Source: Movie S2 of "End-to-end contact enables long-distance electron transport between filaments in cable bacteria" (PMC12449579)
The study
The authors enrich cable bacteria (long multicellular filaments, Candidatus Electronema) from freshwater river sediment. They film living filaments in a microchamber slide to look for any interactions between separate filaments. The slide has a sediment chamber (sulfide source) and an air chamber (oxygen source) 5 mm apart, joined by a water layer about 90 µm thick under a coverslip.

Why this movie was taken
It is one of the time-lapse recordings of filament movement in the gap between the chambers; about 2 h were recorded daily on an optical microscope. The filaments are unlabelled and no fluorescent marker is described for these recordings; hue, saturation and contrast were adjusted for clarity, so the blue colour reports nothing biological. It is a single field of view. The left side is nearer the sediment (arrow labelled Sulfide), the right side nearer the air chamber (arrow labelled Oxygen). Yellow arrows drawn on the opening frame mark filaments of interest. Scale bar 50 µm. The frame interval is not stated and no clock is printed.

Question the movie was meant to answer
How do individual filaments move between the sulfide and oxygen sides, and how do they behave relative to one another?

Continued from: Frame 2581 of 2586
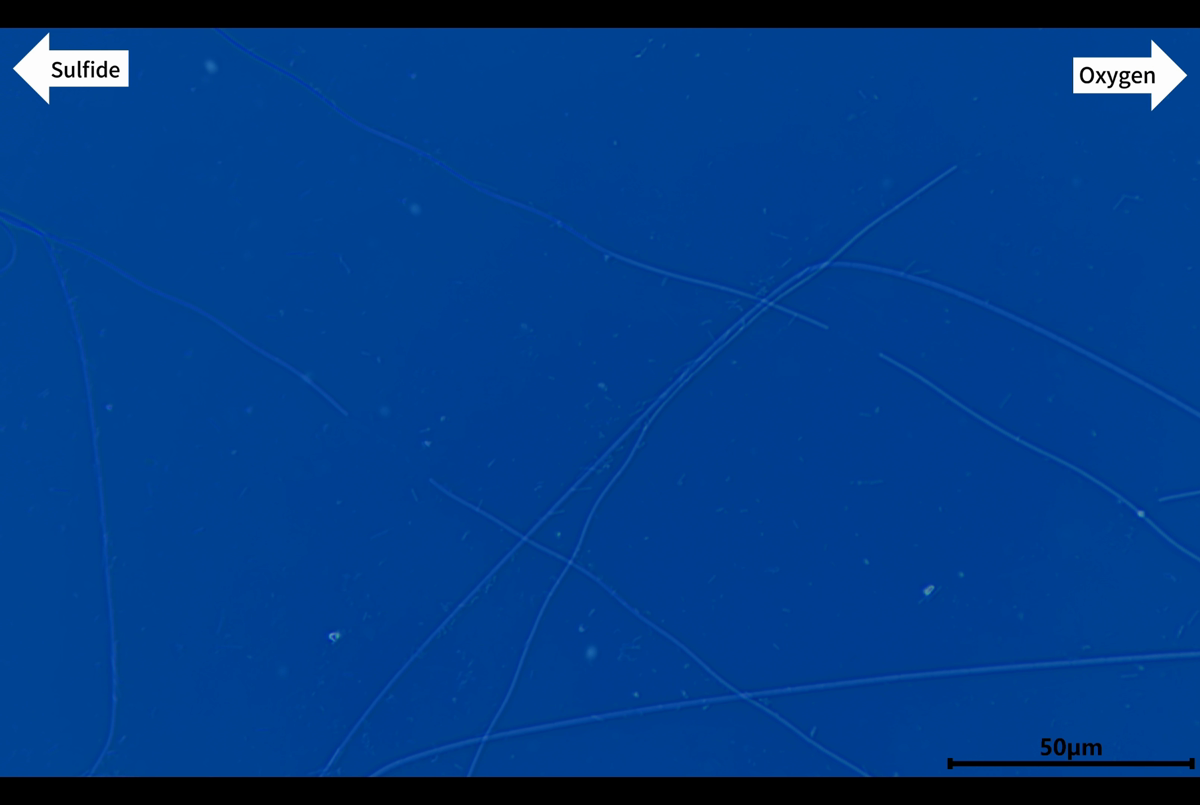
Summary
Cable bacteria join electron-donating cells in sulfide to electron-accepting cells in oxygen through conductive fibres, as known from other work, and they glide, probably on slime. Here every measured tip crept at only about 0.3 to 0.6 µm per minute along its filament's own path. The marked filaments began about 7 µm apart, approached from both sides and met end to end around minute 9, leaving only a faint dip where their end cells faced each other. They did not stay still. While in contact, the sulfide-side filament stopped and reversed, its partner kept gliding in its original direction, and their junction slid nearly 3 µm toward sulfide with no doubling or buckle. After about 9 minutes the sulfide-side filament outran its partner, and a gap opened around minute 18. The oxygen-side filament trailed on, stopped, and reversed only around minute 24. The gap reached about 12 µm by about minute 34. These times assume evenly spaced frames of about 0.8 seconds, which fits both captions; the true spacing could be nearer 1 second.

Meanwhile, neighbouring filaments advanced, retreated and reversed independently while most particles stayed put, so active gliding explains the movement better than flow. Electron exchange was never observed.

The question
The movie answers this partly. It clearly shows individual filaments creeping in both directions and reversing without turning, with no collective migration toward oxygen or sulfide. It also shows one reversible end-to-end meeting: approach (frames 1 to about 700), joint slide toward sulfide (about 850 to 1376), parting with both still moving toward sulfide (1376 to about 1750), and retreat by both (about 1800 to 2586).

Whether the filaments sensed each other remains unresolved. It is one encounter, and all six free ends that could be followed reversed once, whether or not they met another end: besides the marked pair, the end nearer sulfide (about frame 860), the crossing end at the oxygen edge (about 1020), the mid-field end (about 1350) and the paired filaments' tip (about 2290). Most filaments leave the field, so full passages between the two sides cannot be followed.

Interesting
1. The pair moved as a train before parting. Texture on both filaments shifts toward sulfide together with the junction, so the shared movement is well supported. Whether the oxygen-side filament pushed its partner into reversing, the partner reversed by itself and was followed, or a weak bond linked them is open. Labelling the end cells, or cutting one filament behind its tip during contact, would help separate these.

2. Filaments reverse without visible tip contact. An internal switch or local chemistry could coordinate this along the chain; abrupt changes of direction are known from other work (PMC7071850). The reversals are certain, the cause is not. Comparing reversal rates in isolated and touching filaments, with oxygen and sulfide microsensors, would show whether contact adds anything.

3. At the oxygen edge, another filament's end crosses the marked oxygen-side filament, emerges about 3 µm beyond it by frame 1046, then draws back and lies about 5 µm away by 2581. Filaments can thus pass over each other's flanks without visible sticking, which makes the lack of overlap at the end-to-end meeting more notable. One case each proves nothing; many encounters at higher resolution would.

4. A tiny rod, probably a small bacterium, moves ahead of the paired filaments' advancing tip at 3 to 5 µm, then stays behind when the tip retreats. The tip may push it through unseen slime, or it may move independently. This is speculative; staining extracellular polymers would test it.

